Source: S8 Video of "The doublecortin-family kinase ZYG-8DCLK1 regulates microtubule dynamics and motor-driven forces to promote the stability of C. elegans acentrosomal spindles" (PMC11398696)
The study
The authors remove ZYG-8, a microtubule-associated doublecortin-family kinase, from C. elegans oocytes, whose meiotic spindles lack centrosomes, using auxin-inducible degradation, and examine the spindles.

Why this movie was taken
It is the no-auxin control for acute ZYG-8 removal in a bmk-1(ok391) loss-of-function mutant (BMK-1 is kinesin-5). The oocyte carries degron-tagged ZYG-8 and was dissected into medium with vehicle only, so ZYG-8 is not degraded. KLP-18 (kinesin-12) was depleted by RNAi, which is already known to give spindles with a single central pole and microtubule plus ends pointing outwards. Green is GFP::tubulin (microtubules); magenta is mCherry::histone (chromosomes). ZYG-8 also carries GFP but is not detectable at these settings. Single panel, spinning disk confocal, maximum projection of 15 planes 1 µm apart. The printed clock runs from 0.0 to 15.0 min over 31 frames, about 30 s per frame (the methods state 20 s). Scale bar 5 µm.

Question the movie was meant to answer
How do the spindle and chromosomes behave over time in this mutant when no auxin is added?

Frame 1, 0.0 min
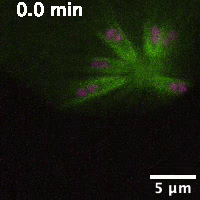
The oocyte is holding a monopolar meiotic spindle, with its bivalents spread around one shared pole. Worm oocytes lack centrosomes, so microtubules assemble around the chromosomes and motors and crosslinkers sort them, normally into two poles. KLP-18 (kinesin-12) is known to push minus ends outward to make that bipolar array. Without it, minus ends gather centrally and plus ends point outward. BMK-1 (kinesin-5), a second outward sorting force that KLP-18 and dynein normally mask (PMC8963883), is non-functional here. ZYG-8 is still present, so this control shows what the weakened motor set does before ZYG-8 removal is tested.

GFP::tubulin marks thick bundles converging on a common centre, and mCherry::histone marks six chromosome masses, matching the six bivalents expected in meiosis I (two lie close together). Several are clearly two-lobed, with lobes about 0.9-1 µm apart along the radius, consistent with paired homologs that have not separated. They sit roughly 4-6 µm from the pole, towards the plus ends, with microtubules running along their sides; one bundle extends past its bivalent. That fits the lateral attachments known in this oocyte and probably a metaphase-like state, though one frame cannot exclude early anaphase. The spindle lies near the oocyte's edge, and the dark area beyond it is outside the cell; the visible cytoplasm holds no second microtubule array. Whether the pole and the chromosome distances hold is the question ahead.

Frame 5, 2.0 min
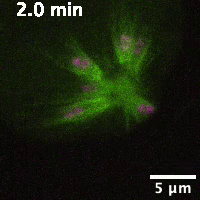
The oocyte keeps adding microtubules to a spindle that stays monopolar. Total GFP::tubulin signal in the array rises by roughly half over these two minutes while mCherry::histone stays nearly level, so assembly is a better explanation than a change of focus. No second pole appears, and all six bivalents remain arrayed around the shared centre. Dynein is known to hold minus ends together in monopolar worm spindles (PMC8963883) and probably does so here; this control cannot show how much ZYG-8 contributes.

The whole array shifts about 3 µm, and the faint cytoplasmic boundary moves with it, so this is probably oocyte drift rather than transport within the cell.

The bivalents do not move in concert, and their mean distance from the middle of the array is unchanged at about 4.4 µm. The middle one looks nearer to the pole by over 1 µm, while the close pair stays roughly where it was. The two bivalents nearest the oocyte edge converge from about 10 to 8 µm apart, yet one of them moves over 1 µm away from the close pair. That mixture fits tilting or swinging of individual arms, so a coordinated poleward movement is not supported. Homologs show no clear separation. GFP::tubulin bundles still run past several bivalents, and a short thin one now projects from the pole side near the oocyte edge, in keeping with continued assembly.

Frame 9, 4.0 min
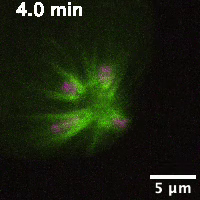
The bivalents now draw in around the single pole while the spindle stays monopolar. The separations between the main chromosome masses shrink steadily by roughly a fifth to a quarter, and most masses end about 1 µm closer to the centre. This happens in several directions, so a simple tilt explains it poorly, although splaying in depth could contribute. The previous note found no coordinated poleward movement; this interval gives tentative support for one.

In other monopolar worm oocyte spindles, chromosomes sit toward the plus ends and then move to the pole at anaphase. This may be an early stage of that, but spindle contraction would look similar, and no homolog separation is clear.

Six masses now appear as about four because the upper pair overlaps and the middle bivalent slides over its neighbour in projection; none has been lost. GFP::tubulin bundles still flank the bivalents and extend beyond them, so lateral contacts probably persist. The oocyte edge again shifts with the array, consistent with continued drift.

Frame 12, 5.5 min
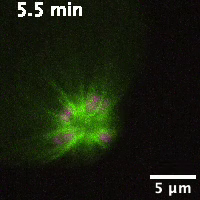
The bivalents keep moving in toward the single pole and now form a tight ring around it. Distances across the array fall by nearly another third (from roughly 6.5-8 µm to 4.5-5.5 µm), with masses on all sides closing together. This strengthens the case for real inward movement over tilt.

The GFP::tubulin array shrinks too, but less: its mean radius falls by about 15% while that of the chromosomes falls by about 30%. The bivalents are therefore moving inward relative to the microtubules as well as with them. Total GFP::tubulin hardly changes as signal concentrates between chromosomes and pole, so the array is mainly drawing in or packing rather than losing polymer, although many outer bundles shorten or fade and a few thin ones still extend past the bivalents.

In monopolar worm spindles bivalents move coordinately to the minus ends at anaphase, and they still do so when spindle shrinkage is prevented by depleting MCAK/KLP-7 (PMC4481507). The same inward movement occurs in oocytes lacking both KLP-18 and BMK-1 (PMC8963883). Monopolar anaphase, probably with dynein supplying minus-end-directed force, is therefore the best reading here.

The upper pair resolves into two masses again, supporting six bivalents. One or two masses look unevenly lobed, but the homologs are not clearly apart, so anaphase onset is inferred from the movement alone. The oocyte continues to drift.

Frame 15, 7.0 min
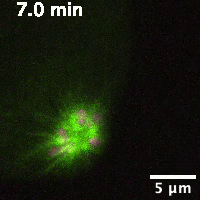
The monopolar spindle compacts further, turning from a star of radial bundles into a rounded mass with bivalents around its rim. Chromosome spacing falls by over a quarter across the narrower axis (from about 4.6 to 3.3 µm) but only by about an eighth toward the lower-left bivalent (about 5.7 to 5.0 µm), so the contraction is no longer even; tilt could contribute to that difference. Chromosomes and microtubules now draw in at about the same rate.

GFP::tubulin bundles on the cytoplasmic side shorten or disappear progressively, while a few persist beyond the left and lower-left bivalents. Total tubulin signal falls only slightly, so inward packing probably accounts for more of this than loss of outer plus-end segments. The pole centre is dimmer than the surrounding band around 6.5 min, so minus ends may be gathered as an open ring. Early pole disassembly, known from anaphase in bipolar worm spindles, is another possibility, but the gap has largely filled by 7 min.

The three masses on the left and lower left merge into one arc in the mCherry::histone signal, so the six bivalents are harder to count but none is lost. The two lobes of the top bivalent stay about 0.9 µm apart. Homolog separation is therefore not resolved, and anaphase still rests on the inward movement. Spindle and oocyte edge continue to drift together.

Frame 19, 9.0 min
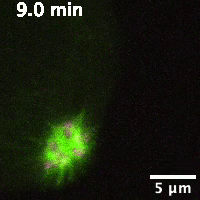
The monopolar spindle goes on compacting, but more slowly and mainly across its narrow axis. Bivalents on opposite flanks move from about 3.8 to 2.7-2.9 µm apart, while the top-to-lower-left span falls less, from about 5 to 4.5 µm. The mean distance of the chromosomes from the centre drops by less than a tenth in these two minutes, so most of the poleward movement is over.

GFP::tubulin now fills the formerly dim centre, which weakens the earlier suggestions of an open minus-end ring or early pole disassembly. Continued inward packing of microtubules around the pole is more likely, because total tubulin signal stays level, although overlap in depth could also hide a gap. Long bundles toward the cytoplasm fade, while short tapered ones emerge from the lower side from about 8 min and from the upper side by 9 min. The array is therefore still remodelling, through new growth, bundling of existing microtubules, or both.

The top mCherry::histone mass keeps two radially arranged lobes roughly 0.9 µm apart, about the spacing they had at the start, so its homologs are not measurably separating. All six bivalents remain: three are distinct at the top and right, and the other three touch along the left and lower rim. Drift continues.

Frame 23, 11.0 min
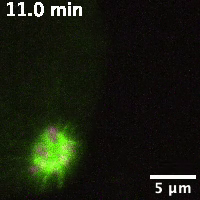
The monopolar spindle has nearly stopped contracting and now holds a compact form. The top-to-lower-left chromosome span stays near 4.5 µm, and the flanking bivalents move only slightly closer (to roughly 2.6 µm across the narrow axis). The mean chromosome distance from the centre is steady at about 1.6 µm from 9.5 min. The poleward movement was therefore a limited phase, and it leaves the chromosomes grouped around the pole rather than fused on it.

GFP::tubulin still fills the interior, with no second pole. The tapered bundle on the upper side shortens progressively, while two or so on the lower side persist, so individual bundles remodel even though overall size is stable.

All six bivalents can now be told apart in the mCherry::histone signal. The left mass is one bivalent with two lobes, and the lower-left mass shows two lobes as well. The lobes of the top and left masses stay about 0.8-1 µm apart, as they were at the start. In klp-18(RNAi) oocytes chromosomes do not segregate into distinct groups at anaphase, because both homologs face the same pole (PMC5614648; the shared-pole explanation is my reading). Small or absent spreading therefore does not argue against anaphase, but neither does this movie show cohesion being released. Drift continues.

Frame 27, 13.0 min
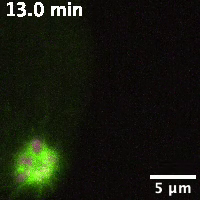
The monopolar spindle makes one more small inward adjustment, along its longer axis, and becomes nearly round. The lower-left bivalent, which had protruded beyond the dense microtubules, is drawn closer: the top-to-lower-left span falls from near 4.5 to about 4 µm between 11 and 13 min, while the flanking bivalents stay about 2.5-2.8 µm apart. The mean chromosome distance from the centre drops by about a tenth. A change in tilt could produce much of this late step.

GFP::tubulin bundles on the lower side become thinner and fainter but do not all vanish. Total GFP::tubulin, nearly level since about 3 min, now falls by roughly a seventh while mCherry::histone does not. Spindle microtubules are therefore probably starting to be lost, although bleaching of GFP could account for part of the decline. Dense tubulin still fills the interior, with no second pole.

The top mCherry::histone mass looks shorter and rounder, with its two lobes less distinct, the opposite of what visible homolog separation would give. The left mass remains elongated without splitting. The homologs are thus still not visibly parted, and the oocyte continues to drift.

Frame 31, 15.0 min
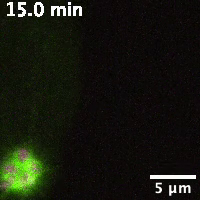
The monopolar spindle has settled into its compact form. The top-to-lower-left chromosome span stays near 3.5-4 µm and the flanking bivalents remain about 2.7 µm apart. The mean chromosome distance from the centre is steady at about 1.4 µm, so inward movement has effectively stopped, with chosen positions around the pole kept rather than a collapse onto it.

GFP::tubulin still fills the interior, but its total keeps declining while mCherry::histone does not, more than the few percent cut off at the edge of view can explain. Loss of microtubules is likely, with some GFP bleaching possible. The short tapered bundles on the lower side persist to about 14 min, then mostly fade, although drift is carrying that side toward the edge of view. All six mCherry::histone masses can be followed, the lower-left one until it reaches that edge, and none visibly splits.

Overall, with ZYG-8 present but KLP-18 depleted and BMK-1 inactive, this spindle kept one pole while its bivalents moved inward and the array compacted, mostly between 2 and 7 min, without fragmenting. The movement therefore does not require BMK-1 activity, in agreement with other klp-18(RNAi) oocytes lacking BMK-1 (PMC8963883). Its course fits monopolar anaphase, although homolog release itself was not seen. Whether ZYG-8 helps maintain the spindle can only be judged against auxin-treated oocytes.

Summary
This acentrosomal oocyte spindle gathers microtubule minus ends at one pole. Without KLP-18, minus ends are known not to be sorted outward, and BMK-1, a back-up sorting motor, is inactive here. At 0 min six bivalents lay 4-6 µm from the pole, flanked by GFP::tubulin bundles. Over the first 2-3 min the array gained roughly half again as much tubulin signal without closing. From about 2 min bivalents moved in from all sides. Their mean distance from the array's centre fell from about 4.4 to 1.9 µm by 7 min, and the radial star became a rounded mass. Movement then slowed, reaching about 1.6 µm by 9.5 min and, after a small late step that tilt could explain, 1.4 µm by 13-15 min. The chromosomes moved in further than the array shrank, so they probably travelled along microtubules as well as being carried by compaction. Total tubulin stayed nearly level from about 3 to 11 min, so inward packing explains most of the shrinkage; it declined afterwards. No second pole formed. All six bivalents can be followed, and those with clear lobes kept them about 0.8-1 µm apart. The oocyte drifted throughout, which accounts for most of the spindle's displacement.

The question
The movie answers this well for one oocyte. Without auxin, the spindle stays monopolar and intact for 15 min, and its chromosomes move inward around the pole and then hold. The frames at 2, 4 and 7 min show the main movement; those at 11 and 15 min show the compact form. This matches monopolar anaphase, in which bivalents move coordinately to the minus ends (PMC4481507), also without BMK-1 (PMC8963883). Anaphase is the likely reading rather than a proven one: homolog release is not resolved, and some metaphase-arrested monopolar spindles also bring chromosomes in (PMC4481507). The paper's auxin-treated companion movie of this genotype likewise keeps one pole and draws its chromosomes in to a similar final size. That suggests ZYG-8 is dispensable for this movement once KLP-18 and BMK-1 are gone, but single movies cannot exclude differences in rate.

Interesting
1. Bivalents move in faster than the microtubule array shrinks between about 2 and 5.5 min. Minus-end-directed transport along lateral bundles, with dynein a known contributor, could drive this on top of spindle shortening. I am confident in the movement and moderately so in the split between transport and compaction, because this is a projection. Test: partially deplete dynein in this genotype, and image a separase or ring-complex marker to time anaphase onset.

2. Tubulin signal rises early, holds level through the main compaction, then falls by about a quarter from 11 to 15 min. Assembly, inward packing and finally disassembly would give this order; bleaching may add to the fall, and a few late saturated pixels slightly understate the packed signal. Confidence is moderate. Test: measure unprojected stacks with a bleaching control, and track photoactivated marks on outer bundles.

3. Bivalents stop around the pole instead of fusing on it. Crowding of six bivalents within dense microtubules may be enough. Plus-end-directed force from KLP-19 is less likely if this is anaphase, because its rings normally leave the chromosomes then (PMC4481507). The stop is clear; the mechanism is a guess. Test: follow KLP-19 rings and chromosomes together in three dimensions.

